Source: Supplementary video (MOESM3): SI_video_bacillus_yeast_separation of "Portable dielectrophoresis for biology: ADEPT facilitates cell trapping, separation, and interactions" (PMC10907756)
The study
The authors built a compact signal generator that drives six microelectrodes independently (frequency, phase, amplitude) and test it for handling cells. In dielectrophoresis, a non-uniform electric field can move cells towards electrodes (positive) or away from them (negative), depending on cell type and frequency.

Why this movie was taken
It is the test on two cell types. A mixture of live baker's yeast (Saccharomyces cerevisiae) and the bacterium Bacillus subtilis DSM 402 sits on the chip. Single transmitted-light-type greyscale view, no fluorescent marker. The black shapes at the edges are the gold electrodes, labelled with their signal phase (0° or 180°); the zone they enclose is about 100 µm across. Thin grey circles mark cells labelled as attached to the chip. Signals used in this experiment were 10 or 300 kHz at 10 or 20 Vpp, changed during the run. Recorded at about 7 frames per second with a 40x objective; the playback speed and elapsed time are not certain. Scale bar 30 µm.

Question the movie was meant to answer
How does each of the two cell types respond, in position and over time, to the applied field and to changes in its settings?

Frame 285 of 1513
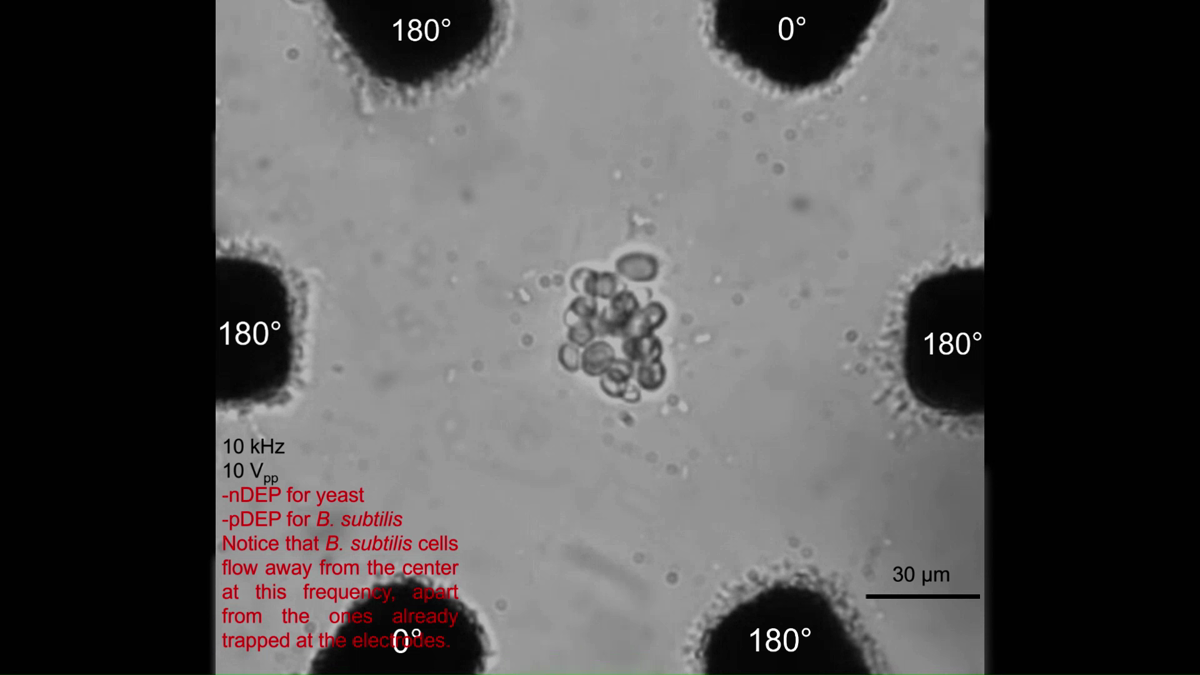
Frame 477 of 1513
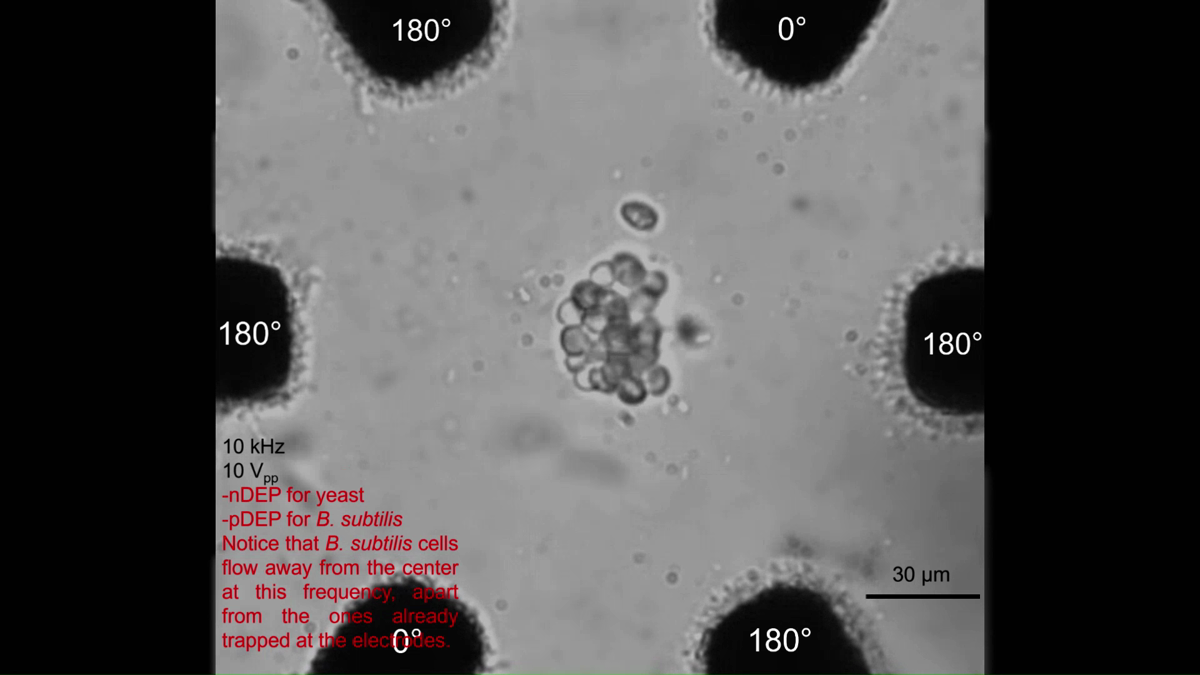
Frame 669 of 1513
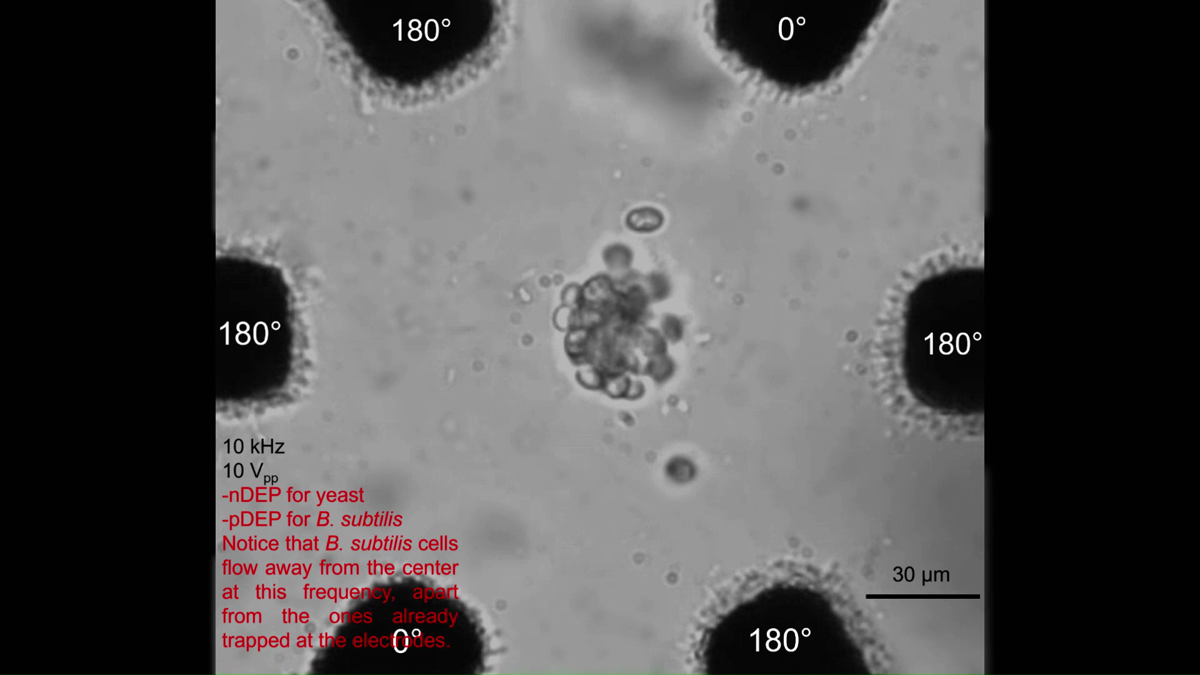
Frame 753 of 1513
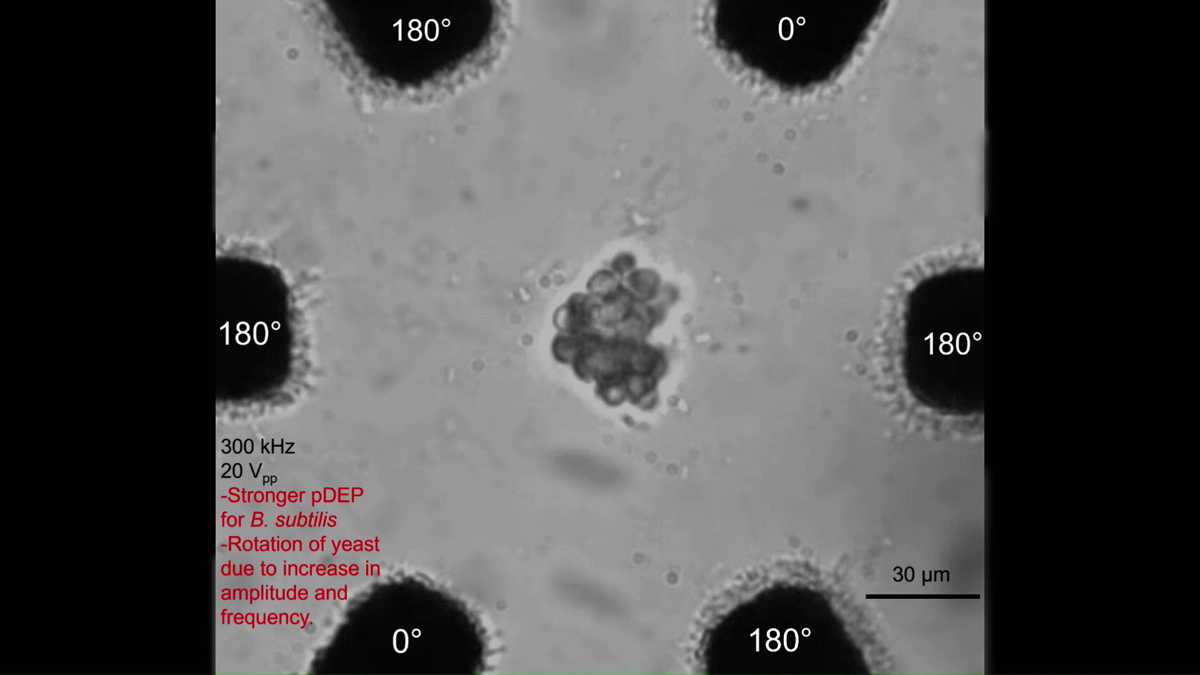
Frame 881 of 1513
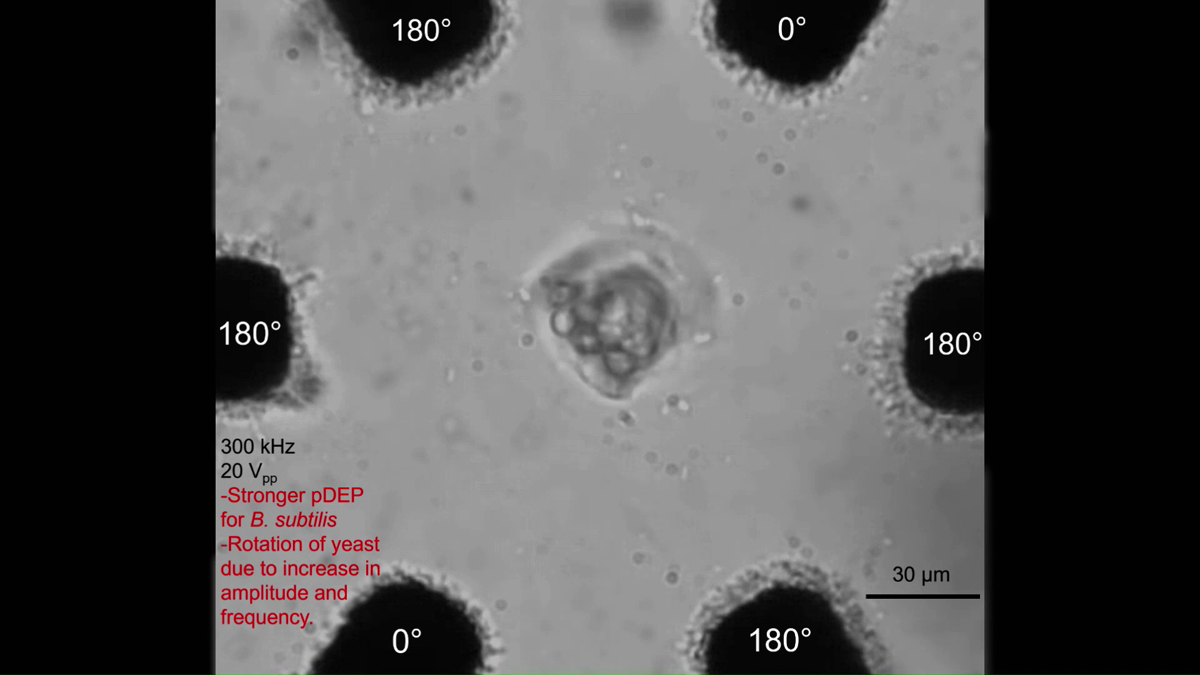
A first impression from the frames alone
Sustained one-way spin of an isolated yeast at the low-frequency, low-voltage setting. Seen: about seven full counterclockwise turns in frames 481-669, nearly in place, continuing until a clump sweeps the cell into the group. The caption attributes yeast rotation to the later rise in amplitude and frequency, so rotation exists without that rise. Established: ideal 0°/180° phases do not give a circularly rotating field, although cell or electrode impedance differences, neighbouring bodies or electrothermal flow can create torque. Inference: a small phase error or local shear turns the cell. The handedness matches the later swirl, which hints at one common cause.

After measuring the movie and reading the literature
Lone yeast spins, probably because the field rotates
One lone yeast cell beside the trapped clump turns steadily counterclockwise about seven times at the gentle electrical setting, probably because the electrodes were driven with quarter-cycle (90°) phase steps that make the field itself rotate, although this movie labels them only 0° and 180°.

The reader saw correctly. An ovoid yeast arrives above the trapped cluster, stays almost in place, and turns counterclockwise until a clump carries it into the group. In this one cell, 74 of 74 steps go the same way, with 7.02 turns between frames 481 and 670. A texture tracker agrees in 19 of 20 steps, the exception being a probable skipped frame. The caption and text link yeast rotation to later, stronger settings, so spin at 10 kHz, 10 Vpp is real and absent from the passages read.

What causes it was not tested: there is no field-off stretch, no reversed phase order, no flow tracer and no second run with a tracked cell.

The reader's premise is probably wrong. The drive was taken to be 0°/180°, as printed here. The main text gives 0, 90, 180, 0, 90, 180. MOESM5 is the same run turned by 180°, with the same spinning cell, and its labels include 90°. Fig. 4h-i repeats 0/180, while Fig. 4b, from the live/dead experiment, shows 90° at the left and right electrodes.

With 90° steps the field itself rotates. An idealised calculation gives one sense everywhere, no torque at the centre and more further out; the printed labels would give none. This fits the off-centre spin and a cluster creeping the same way, faster at 300 kHz, 10 Vpp. A generic yeast model expects a weak response at 10 kHz and about 24 times more at 300 kHz. The reader's hunch of one common cause is therefore plausible; the phase-error cause is not needed.

Several measurements go against this. The cluster and an edge cell hardly turn in the final 10 kHz segment, and sticking is only a guess. The cluster did not speed up for over 100 frames after the 300 kHz, 20 Vpp caption appeared. A second, poorly resolved cell seemed to spin faster nearer the centre, against the radius rule, and its ellipse fit was mixed. The slowing of the main cell with distance rests on 13 half-turns of one cell. MOESM4 clusters under 90° labels showed a clear counterclockwise sense in 1 of 3 stretches, and a MOESM2 cluster at 4 MHz turned clockwise. Flow-driven torque remains possible.

Rotating trapped cells with 90° phase-shifted electrodes from 10 kHz upward is established. This is most likely ordinary electrorotation in one yeast cell, useful mainly as a warning that the electrode labels on this movie and Fig. 4h-i disagree with the text and with MOESM5.

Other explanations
1. Torque from local flow (AC electro-osmosis, electrothermal or travelling-wave flow), about 15%, possibly a contributor: induced-charge flow rotates yeast at 500-1000 Hz in low-conductivity medium (PMC10968096), and spin rate varies with orientation (28.8-43.3° per step), which fits shear, but also a non-circular field or nearby debris. Against: no orbiting for over 100 frames and no vortex seen; flow was not measured.
2. Small phase error or unequal impedance on a true 0°/180° drive (the reader's inference), about 6%: the text and MOESM5 labels contradict the premise, and a 2° error at one electrode gives about 20-fold less torque in the model. Its sign varies with position, but one clear cell at one place cannot test that.
3. Shear from the turning cluster, about 2%: the cluster turns about 30 times slower, and direct rolling contact would give the opposite sense.
4. Self-rotation in a non-rotating field, about 2%: in PMC3988152 it occurs near crossover, at 0.01 S/m or less, over electrode edges; here 0.1 S/m, nDEP, in-plane.
5. Tracking or aliasing artefact, <1%: two trackers and two copies of the run agree.

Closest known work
Nearest, opened in part: PMC6771916 - cells held by negative DEP and rotated by 90° phase-shifted electrodes swept 10 kHz-10 MHz. Same mechanism and frequency range; differs in human cells, four electrodes per cage, and alternating DEP and rotation signals. Source PMC10907756 (opened): states 90° phases and rotation at higher amplitude, not at the low setting. PMC10968096 (opened in part): yeast rotated by electro-osmotic vortices at 500-1000 Hz, sense set by position. PMC3988152 (opened in part): self-rotation in a non-rotating field under different conditions. Abstracts only: PMC3540069, PMC7143223, PMC6190253. Left as new: only that one yeast spun at 10 kHz, 10 Vpp under this trapping pattern.

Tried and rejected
MOESM5 as independent repeat: same run. MOESM2/MOESM4 clusters as a test of 90° against 10° drive: mixed, one clockwise stretch, coarse sampling, tracker often off the cluster in MOESM2. Cells at 379-415 and 679-703: low correlation and near-round, kept as suggestive only. Cluster speed at 300 kHz, 20 Vpp after frame 874: blurred. First crops missed the cell and were redone. Co-field versus anti-field sense: not testable without the phase sign convention and image mirroring.

